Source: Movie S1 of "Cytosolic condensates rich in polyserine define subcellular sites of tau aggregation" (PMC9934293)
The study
The authors use HEK293 tau biosensor cells, which stably express CFP- and YFP-tagged tau K18 fragment with the P301S mutation. Tau aggregation is triggered by lipofecting clarified brain extract from tau transgenic (Tg2541) mice. They ask how SRRM2, an RNA-binding protein normally found in nuclear speckles, relates to tau aggregates.

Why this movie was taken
It is part of the live imaging that follows SRRM2 and tau over time in the same living cells after seeding. Red is SRRM2-Halo (full-length SRRM2 Halo-tagged at its own chromosomal locus); green is tau-YFP, which becomes bright where tau aggregates; blue is probably Hoechst (DNA), as in the related figure. Single panel, many cells in view. The related figure used 10-min intervals over 48 h; whether this applies to this file (251 frames) is not stated. No clock or scale bar is visible in the first and last frames.

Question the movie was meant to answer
Where is SRRM2 in the cells over time, including during any cell divisions, and where and when does bright tau signal appear relative to it?

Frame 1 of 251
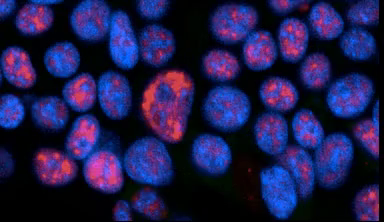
These HEK293 cells carry two systems that normally stay apart: nuclear speckles in the nucleus, and tau in the cytoplasm. SRRM2 is a scaffold protein of speckles, the RNA-rich bodies between chromatin regions that store and supply splicing factors. From other work, speckles disperse when the nuclear envelope breaks down in mitosis and re-form in the daughter nuclei, so division briefly gives SRRM2 access to the cytoplasm. The tau K18 P301S reporter stays soluble until seeds from the brain extract template its assembly, which concentrates tau-YFP into bright inclusions. The experiment asks whether SRRM2 leaves its speckles for those inclusions, and when.

At the start, the cells look to be in interphase, with smooth, rounded nuclei and no clear condensed chromosomes. SRRM2-Halo is almost entirely nuclear, gathered in irregular patches and avoiding round zones that are probably nucleoli. Its level varies greatly between neighbours, perhaps through uneven Halo labelling or expression. One unusually large nucleus holds extensive, very bright SRRM2 domains, mostly along its periphery; it may be polyploid or stressed. A few faint SRRM2 puncta lie outside the well-stained nuclei, of unclear origin. Tau-YFP is barely detectable and forms no bright inclusions, consistent with soluble, unaggregated tau.

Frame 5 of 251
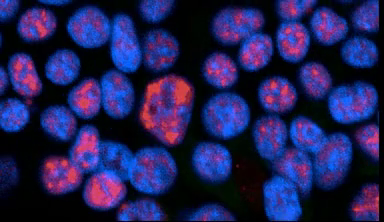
The cells remain in interphase and keep SRRM2 in their nuclei, with no sign yet that it is moving toward tau. The larger speckle domains hold their form: the brightest small nucleus keeps two broad SRRM2 masses separated by a DNA-rich band, and its elongated neighbour still has SRRM2 around a probable nucleolus. In other work, speckle proteins exchange within seconds while the speckle itself persists for hours, so this stability probably reflects steady turnover around a lasting RNA–protein scaffold.

The large nucleus becomes more angular, perhaps from crowding or changing cytoskeletal tension, but its SRRM2 stays peripheral. Nuclei shift modestly past one another as cells move within the layer. Among the bright nuclei, one with very little SRRM2 gradually appears, most likely by entering the focal plane.

Tau-YFP still forms no bright inclusions. Seeds may not yet have been taken up, or their growth may still be below detection.

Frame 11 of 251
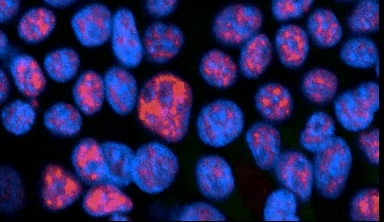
The cells stay in interphase and keep SRRM2 in nuclear speckles, while whole nuclei turn and deform around them. The clearest case is the round nucleus with a few bright speckles. Their arrangement shifts between frames 7 and 8 and then holds, with a similar number of bright foci throughout. Rotation of the nucleus, probably driven by cytoskeletal forces, explains this more simply than speckles dissolving and re-forming, though some may have changed focal plane.

The large nucleus loses its angular outline and rounds up, so that shape was reversible. Its SRRM2 domains remain extensive but now reach further inward along one side, so they are less strictly peripheral than before.

Outside the nuclei, the puncta in a faint Hoechst-negative patch disappear by about frame 7, perhaps by leaving focus, whereas one beside a nucleus persists. Neither coincides with bright tau. Tau-YFP remains a faint diffuse haze between nuclei, consistent with soluble tau, so nothing yet links SRRM2 outside the nucleus to aggregation.

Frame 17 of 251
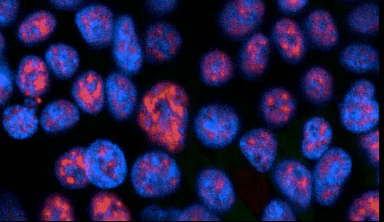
The cells are still in interphase, with SRRM2 held inside intact nuclei as neighbours slide and pull apart. The clearest change is in a cluster of three touching nuclei. One separates from the other two, while the SRRM2-poor middle nucleus becomes sharper, rounder and brighter in Hoechst, probably by moving into focus. Its rounding could precede mitosis, but no condensed chromosomes are visible.

In its SRRM2-rich partner, a broad SRRM2 mass gradually gives way to several compact foci around a probable nucleolus. Either the nucleus turns, exposing a different section, or the speckles remodel; elsewhere, reduced transcription rounds speckles up, but nothing here tests that. In the large nucleus, SRRM2 forms more branching, inward-reaching domains, further weakening the peripheral pattern first described.

The extranuclear SRRM2-Halo punctum persists beside a faint Hoechst-stained body, so a micronucleus or cell fragment is possible. It has no bright tau partner, and tau-YFP remains diffuse.

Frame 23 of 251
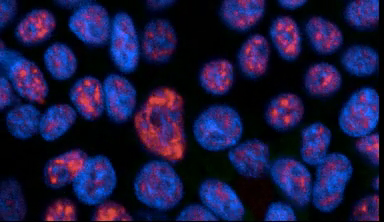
No cell enters mitosis here, and SRRM2 stays within intact interphase nuclei. The rounded, SRRM2-poor nucleus flagged earlier as possibly premitotic never condenses its chromosomes, and its Hoechst rim fades by frame 23, so a passage through focus now explains its brightening better. Its SRRM2-rich partner keeps one compact, round focus for most of the interval, while a broader SRRM2 mass persists on the side facing its neighbour. A probable nucleolus lies between them, so large and compact speckle domains can coexist in one nucleus.

In the large nucleus, SRRM2 forms a clearer arc around a probable nucleolus, leaving a more DNA-rich interior as the nucleus flattens on one side. Nuclear deformation and a changing optical section probably both contribute.

The extranuclear SRRM2 punctum becomes hard to follow as the nearby nucleus shifts and elongates; a bright spot at that nucleus's tip in frame 23 may be the same body. Tau-YFP remains faint and diffuse, without inclusions.

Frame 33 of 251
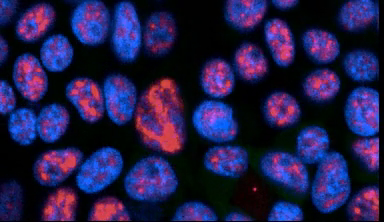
SRRM2 remains nuclear and no cell divides, but the large nucleus rearranges its SRRM2 strikingly. Dense masses at its two ends (frames 25–26) give way to a patchy rim, then by frame 33 to a thick band crossing the interior. Nuclear turning or drift through focus could expose different parts of one connected domain, though fusion or remodelling of speckle material is also possible. Its neighbour becomes indented and unevenly Hoechst-bright around frames 30–31, then partly rounds up without condensed chromosomes, so deformation or overlap with another nucleus is likelier than mitosis.

The spot at a nucleus's tip in frame 23 stands clear of it in frame 25, supporting a separate extranuclear body, before fading from view. Elsewhere, a polygonal, Hoechst-negative area with weak Halo-channel haze shows a punctum intermittently, sharpest in frame 33. This could be cytoplasmic SRRM2, trapped Halo dye or autofluorescence. The area has no bright tau-YFP, while faint diffuse tau outlines the cytoplasm of adjacent cells, still without inclusions.

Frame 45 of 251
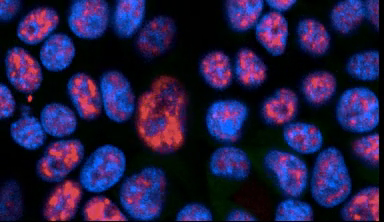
SRRM2 is still housed mainly in interphase nuclei, but one compact SRRM2-Halo body now stays in view outside them. It is absent from the focal plane in frame 33, already clear of the nearest SRRM2-rich nucleus in frame 35, touches its tip around frame 37, then separates again and persists to frame 45. That order fits a pre-existing body moving into focus better than budding. Faint Hoechst haze nearby keeps a micronucleus or cell debris possible; it may be the body seen earlier. It has no detectable bright tau-YFP, so SRRM2 signal outside the nucleus need not mark a tau inclusion.

A nearby nucleus keeps the same arrangement of SRRM2 domains throughout, showing that large speckle assemblies can persist. In contrast, the large nucleus's SRRM2 band breaks into patches, then concentrates toward one end as the nucleus becomes indented, through remodelling, rotation or focus change. No mitosis is visible, and cytoplasmic tau remains faint and diffuse.

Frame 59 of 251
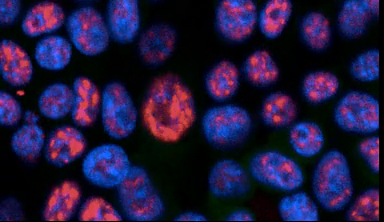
SRRM2 remains in interphase nuclei, and the extranuclear SRRM2-Halo body now looks less like a micronucleus. It keeps pace with the SRRM2-rich nucleus beside it, while the faint Hoechst-stained body stays with a different nucleus, so the gap between the two widens. The SRRM2 body may therefore lie in the first nucleus's cytoplasm, though debris carried along is possible. It dims in frame 52 and returns, probably through focus, and its long axis changes direction as if it tumbles. It still lacks bright tau-YFP.

The large nucleus tapers and becomes angular, then rounds up by frames 57–59 with SRRM2 around a darker interior; its shape remains elastic without mitosis. The ring of SRRM2 around a probable nucleolus in a smaller nucleus gives way to several round foci, through turning or speckle remodelling. By contrast, a bright elongated nucleus narrows while its main SRRM2 masses persist. Cytoplasmic tau remains diffuse, so no inclusion is yet available to recruit SRRM2.

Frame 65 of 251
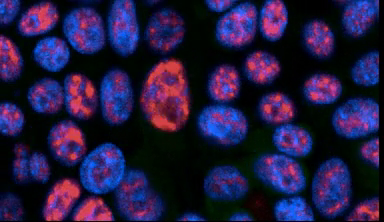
The SRRM2-rich large nucleus is still in interphase but changes shape within a few frames. A thick SRRM2 crescent cups a dark zone, probably a nucleolus, in frames 60–61. The nucleus then bulges to one side, turns pear-shaped by frame 63 with SRRM2 filling its narrow end, and ends elongated with SRRM2 caps at both poles. The dark zone shifts but remains, so rotation and deformation of a lasting architecture probably explain much of this, although speckle material may also remodel. A nearby nucleus rounds up while keeping the same SRRM2 masses, so its speckles move with the nucleus.

Another small, Hoechst-dim nucleus, accompanied by the faint satellite body, becomes irregular and then appears as two lobes side by side, both carrying SRRM2. Without visible condensed chromosomes, lobulation, fragmentation or a repositioned micronucleus is likelier than division.

The extranuclear SRRM2 body fades in frame 60 and then disappears, probably from focus. Tau-YFP stays diffuse.

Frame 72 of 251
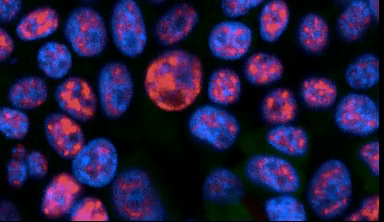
The cells keep SRRM2 nuclear, and one SRRM2-rich nucleus now deserves watching for mitosis. Near frame 71 its Hoechst signal strengthens and its dense SRRM2 masses give way to a more even overlap with DNA. Early chromosome condensation with speckle dispersal could do this, but so could a focus change or an overlapping nucleus, and no separate chromosomes are visible.

The large nucleus reorganizes quickly, then settles. Its polar SRRM2 caps give way to an interior mass by frames 66–67, which then holds its place between the dark, probably nucleolar zone and a DNA-richer region while the nucleus rounds up by frame 72. The final rounding thus needs little speckle remodelling.

The small lobed nucleus stays in pieces, with a third SRRM2-bearing fragment suggested, supporting lobulation or fragmentation over division. A compact Halo punctum appears beside the hazy Hoechst-negative patch only in frame 70, so it is probably mobile or briefly in focus. It has no bright tau-YFP partner; tau remains diffuse.

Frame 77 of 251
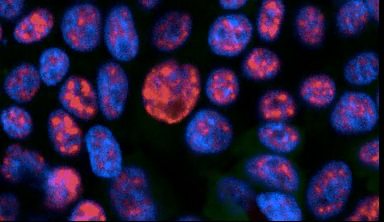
The cells remain in interphase with SRRM2 in the nucleus, and the suspected mitosis does not develop. The nucleus flagged near frame 71 keeps a dense SRRM2 mass and shows no condensed chromosomes, so focus or overlap now explains its appearance better.

The small lobed nucleus instead looks more like one body. Its pieces stay distinct through frame 76, then appear joined in an arch by frame 77, with SRRM2 along the outer edge. This favours lobulation over fragmentation, although superimposed pieces could look similar.

A SRRM2-poor nucleus nearby narrows from round to elongated over frames 74–77, and its Hoechst signal looks more compact. Squeezing or turning edge-on is likelier than chromosome condensation, since small SRRM2 domains remain.

In the large nucleus, the interior SRRM2 mass breaks into scattered patches by frames 76–77 as a notch forms in its edge. The dark, probably nucleolar zone persists, so remodelling or a new optical section is possible.

Tau-YFP stays faint and cytoplasmic, without inclusions.

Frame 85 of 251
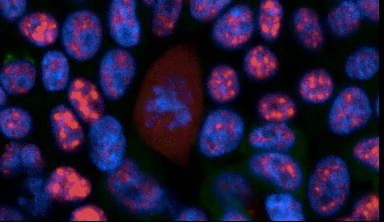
The large cell enters mitosis and releases SRRM2 from its nucleus, the first clear division-linked relocation in this movie. Its nucleus is still bounded and dense with patchy SRRM2 in frame 79. In frame 80, condensed chromosomes lie bare in the cell and SRRM2-Halo spreads dimly and evenly to its edges. Nuclear envelope breakdown and the last speckle disassembly thus fall within a single frame interval; dilution into the larger cell volume explains much of the dimming. SRRM2 stays about as patchy as before up to that frame, so no long prophase dispersal is evident.

The chromosomes first surround a clear centre, then form changing branched arms through frame 85, without separating. This suggests prolonged prometaphase, perhaps with a multipolar spindle, which would fit the suspected polyploidy.

Elsewhere, tau-YFP brightens beside an interphase nucleus, faintly at frames 79–80 and clearly by 82, becoming small perinuclear patches by frame 85. These are the first candidate inclusions, without obvious SRRM2 in them. The mitotic cell has no bright tau, so its SRRM2 release does not depend on visible aggregates.

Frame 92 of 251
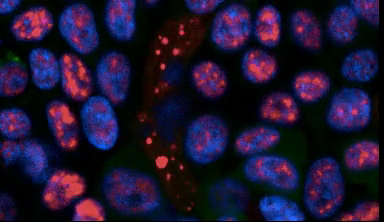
The large cell leaves mitosis, and its SRRM2 condenses in the cytoplasm instead of returning promptly to a nucleus. One SRRM2 focus appears at the cell edge in frame 86, a few by frame 87 while the chromosomes are still condensed, and many by frame 88. By frames 89–92 they stand out as round bodies, one much larger, while the diffuse pool dims. These resemble mitotic interchromatin granules, known from other work to hold speckle proteins until nuclear import resumes. Growth or fusion probably produced the large one.

The cell elongates in frame 87, and by frame 88 a gap separates two SRRM2-containing bodies as the DNA divides into one small and one large mass; both masses are dim and smooth by frames 89–90. This suggests anaphase and furrowing with uneven segregation; by frame 91 the gap is less distinct, through respreading, furrow regression or focus. Neither DNA mass shows clear speckles yet.

The foci have no bright tau-YFP, so SRRM2 condenses here without visible tau aggregation. The candidate tau inclusions beside the other nucleus persist, still without obvious SRRM2, which supports their being real.

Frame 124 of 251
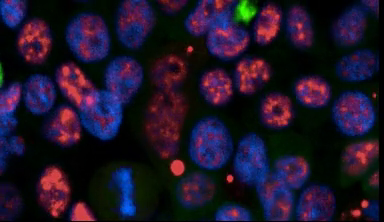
The large cell finally returns SRRM2 to its nuclei, long after leaving mitosis. Its cytoplasmic foci first coarsen into fewer, larger bodies while both DNA masses stay SRRM2-poor. Faint SRRM2 enters them at about frame 116, nearly 30 frames after the DNA divided, and rises steadily to frame 124, as the cluster at one end of the cell shrinks. Dissolving foci probably supply the delayed import. The DNA masses stay pressed together, favouring failed cytokinesis. In other work, an unsatisfied abscission checkpoint keeps SRRM2-containing mitotic granules as larger cytoplasmic bodies and delays speckle assembly (PMC8437436), so that checkpoint could explain the slow return; nothing here tests it.

The cell beside it is in interphase at frame 119, has condensed chromosomes by 121, and is at metaphase by 122–124, with SRRM2 and tau dim and diffuse around an edge-on plate. Near the far corner, a hazy SRRM2 cell with compact DNA at frames 102–104 gives way to foci by frame 106, probably another mitotic exit.

A new tau inclusion appears among interphase nuclei by about frame 110 and brightens quickly; the earlier candidate also strengthens. Neither visibly contains SRRM2, and the SRRM2 foci lack bright tau.

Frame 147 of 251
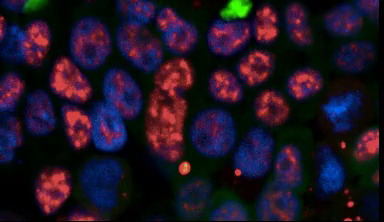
Tau-YFP now brightens inside an SRRM2 body that was already in the cytoplasm, the first overlap of the two in this movie. The large round body left over from the large cell's mitosis shows no bright tau through frame 143, but has a tau-bright interior by frame 147. SRRM2 was therefore there first; the condensate may concentrate tau or capture a seed and favour templated assembly. Overlap at different depths remains possible until the signal proves lasting. The established tau inclusions still lack visible SRRM2.

In the same cell, nuclear SRRM2 recovers strongly, with bright speckles by frame 132. The body persists even so, suggesting that its material exchanges poorly or cannot be imported.

The metaphase cell exits mitosis by frame 132, its DNA decondensing while small SRRM2 foci form in the cytoplasm. Its nucleus remains SRRM2-poor through frame 147; a faint DNA mass nearby may be its sister. Another cell, near the far corner, follows a similar course, and its neighbour has entered mitosis by frame 147, with SRRM2 diffuse.

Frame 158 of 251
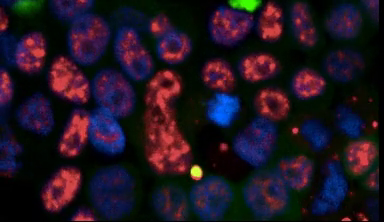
Tau aggregation is now filling the cytoplasmic SRRM2 body from within. Tau-YFP spreads from one or two interior spots (frames 147–149) to a large core with an SRRM2-rich rim by frame 156, then occupies nearly the whole body by frame 158. Body and tau move together beside the large nucleus, so chance overlap at different depths is now unlikely. Tau probably templates onto a seed held inside the condensate and draws in soluble reporter. Other SRRM2 foci still lack bright tau, so cytoplasmic SRRM2 alone is not enough to show aggregation.

In the cell that was at metaphase by frame 124, faint SRRM2 starts to return to the nucleus around frame 156, some 30 frames after anaphase, much like the large cell's delay.

The SRRM2-poor cell next door enters mitosis by frame 149, its SRRM2 becoming too dilute to see clearly. Its chromosomes look ring-like in frames 151–153, plate-like by 156 and compact by 158, consistent with a turning metaphase plate.

The mitotic cell near the far edge separates its chromosomes in frame 155. By frame 158 small SRRM2 foci surround two SRRM2-poor daughter nuclei, repeating the condensation seen at earlier mitotic exits.

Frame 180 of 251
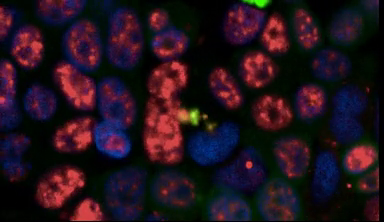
Tau now assembles on SRRM2 foci left in the cytoplasm by a mitosis, and uses up the cell's soluble tau. The compact mitotic cell beside the large nucleus decondenses its DNA from frame 162, when small, tau-poor SRRM2 foci already lie around its SRRM2-poor nucleus. Tau-YFP rises in them at frames 166–168, and tau dominates the largest cluster by frames 174–180. Diffuse tau in that cytoplasm falls about fourfold between frames 168 and 180, while neighbouring cells keep most of theirs, so the clusters are probably growing from this pool.

In other work, tau seeds lodge in SRRM2-positive granules and nucleate growth there (PMC12926022), which fits this order. A faint tau speck apart from the bright foci at frames 161–163 also allows an aggregate that spreads onto them. No sister nucleus is visible, so the clusters may lie in one cell or in two daughters.

The older tau-filled body moves along the large nucleus to meet the cluster. Its tau almost vanishes at frames 162–163 and returns by 168 while SRRM2 stays, probably because the section missed its core.

The far-edge daughters hold diffuse tau and SRRM2 foci without bright tau, so mitotic exit alone is not enough. The large established inclusion still shows no SRRM2.

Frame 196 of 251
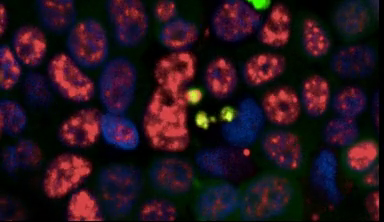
Tau-bearing SRRM2 assemblies keep growing in the cytoplasm, and both components become more evenly mixed in them. The small, dim focus touching the SRRM2-poor nucleus enlarges into a bright, lumpy cluster by frame 188. Its larger neighbour, tau-dominated at frame 180, shows more SRRM2 overlap from then on. Diffuse tau around them becomes almost undetectable by about frame 189 while neighbouring cells keep theirs, so growth may now be limited by soluble tau, and the later change in balance may come from retained SRRM2 or focus. The older round body abuts the larger cluster to frame 185 and is clear of it by 188, so they touched without fusing, as expected of solid-like material.

The cells differ in recovery. The far-edge daughters regain nuclear SRRM2 from about frames 181–184, nearly 30 frames after anaphase, with speckles by frame 196, whereas the nucleus beside the tau clusters remains depleted. Retention by aggregates could explain this, but a nucleus near the far corner also stays SRRM2-poor without tau clusters, so tau is not the only possible cause.

Two apparent exceptions say little about aggregation: the cell below the clusters, with its single SRRM2 focus, has no detectable diffuse tau-YFP, and the far-corner cell has almost none. Without reporter, tau could not brighten there.

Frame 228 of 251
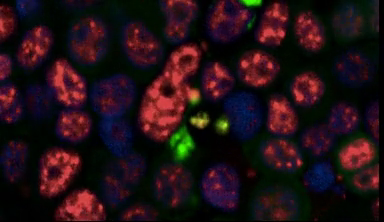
Tau now also assembles without visible SRRM2, showing that the two-component clusters are only one form of aggregate here. Faint tau patches near the lower end of the large nucleus strengthen by frame 217, and a bright, lobed inclusion fills the area by frame 223, then becomes more compact by frame 228. Separate pieces draw together between frames 216 and 222, so gathering as well as rapid templated growth probably builds it, though movement into focus may contribute. I cannot tell which cell owns it.

The mixed tau–SRRM2 clusters persist as separate bodies. In the older round body, tau dominates around frames 201–207, then SRRM2 is again obvious by frames 223–228; a shifting optical section is likelier than tau dissolving.

The cell below the clusters, which lacks detectable tau reporter, shows nuclear SRRM2 rising from about frame 200, with speckles by 209–212; its Hoechst had dimmed earlier too, so part of this may be refocusing. The nucleus beside the clusters stays depleted, consistent with aggregates retaining SRRM2.

The far-corner SRRM2-poor nucleus draws out a tail of DNA that separates as a fragment by about frame 208, and it shrinks by roughly a third. Damage or the start of cell death is likely, so its failure to regain SRRM2 may reflect poor health.

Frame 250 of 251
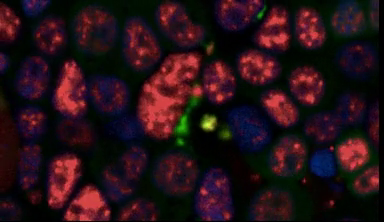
The tau-only inclusion stretches along the large nucleus and reaches the round SRRM2 body, so the two probably share the large cell's cytoplasm. A tau-YFP strand bridges them from about frame 230, then the inclusion thins into an elongated chain by frame 250. Squeezing by the nucleus, or transport along the cytoskeleton, could draw it out. It still contains no clear SRRM2, while the round body now shows SRRM2 with tau mainly on the side touching the strand. Either its tau core has left the optical section or tau has redistributed.

An elongated SRRM2 body beside the large nucleus's opposite tip has no tau-YFP at frame 230, then gains a weak signal from about frames 238 to 246. It may be a third site where SRRM2 precedes tau, although a faint tau strand lies next to it and could overlap.

The larger mixed cluster becomes compact and the smaller one dims, probably by leaving focus. Tau haze is almost absent around them, consistent with the aggregates having used up that cell's soluble tau. Its nucleus remains SRRM2-depleted, with only faint patches.

The large nucleus loses its waist and becomes one broad body without dividing. The far-corner nucleus stays small and SRRM2-poor, becoming smoother and Hoechst-brighter beside its DNA fragment; this looks more like a dying cell than entry into mitosis.

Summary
SRRM2 builds speckles inside interphase nuclei, while the tau reporter stays soluble in the cytoplasm until it is templated into aggregates. Mitosis breaks that separation. Through frame 79, SRRM2 stayed almost entirely nuclear, apart from small bodies like the stable cytoplasmic speckle in companion Movie S2. By frame 80 the large cell's nuclear envelope had broken down, and SRRM2 spread through the cell. It condensed into cytoplasmic foci at mitotic exit (frames 86–92) and began returning to nuclei only at about frame 116. Two other cells regained nuclear SRRM2 after similar delays.

Tau inclusions without visible SRRM2 appeared beside interphase nuclei from about frame 80. Tau first brightened inside a pre-existing SRRM2 body at frames 146–147 and nearly filled it by frame 158. In a neighbouring cell, post-mitotic foci formed by frame 162, gained tau at 166–168 and grew into mixed clusters as the cell's diffuse tau disappeared. A separate tau-rich inclusion formed around frames 217–223. If frames are 10 minutes apart, the first division came about 13 hours in and the first overlap about 24 hours in.

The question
The movie answers this partly. Location is clear: SRRM2 is in interphase speckles (frames 1–79), diffuse in mitosis (80–85, 124, 147), in cytoplasmic foci at exit (86–92, 132, 156–158, 162), then nuclear again about 28–30 frames after the chromosomes separate in three cells (from about 116, 156 and 183). In two places bright tau appeared within SRRM2 foci that were already present (146–158; 166–180), and weakly in a possible third (238–246). Tau inclusions also formed without visible SRRM2, and many foci never gained bright tau, including those of cells that held diffuse reporter, so neither requires the other on this timescale. Two foci-bearing cells had little or no detectable reporter and are not fair negatives. The movie cannot show that the foci cause aggregation: there is no unseeded or SRRM2-depleted comparison, few examples, one focal plane, and uncertain cell ownership. Other work finds tau seeds lodging in SRRM2-positive granules before aggregates grow there (PMC12926022).

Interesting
1. SRRM2 foci outlast mitosis by similar times in three cells, about 28–30 frames before nuclear return (88–116; 126–156; 155–183), even without bright tau. A shared delay suggests regulated release. In other cells an active abscission checkpoint keeps such granules as larger bodies and delays speckle assembly (PMC8437436); the tag or imaging stress could also contribute. The delay is fairly certain, its cause unknown. Track untagged SRRM2, an import reporter and abscission in unseeded cells, with the checkpoint inhibited.

2. Two aggregate types coexist, probably in the large cell: a tau-rich strand touches an SRRM2-containing body (frames 230–250) without visibly acquiring SRRM2. They may differ in tau structure, or no free SRRM2 may remain. I am moderately sure of the difference, less of shared ownership. Use a membrane marker, z-stacks and FRAP, and test seeding by each type.

3. The nucleus beside the mixed clusters stays SRRM2-poor from about frame 162 to the end, and diffuse tau around it falls about fivefold between frames 168 and 183 while neighbours keep most of theirs. Using up soluble tau is well supported. Sequestering of SRRM2, which could impair splicing, is less so: a far-corner nucleus also stayed depleted, though it shrank, shed a DNA fragment and may be dying. Photoconvert the SRRM2 in clusters, dissolve the foci, and measure splicing.

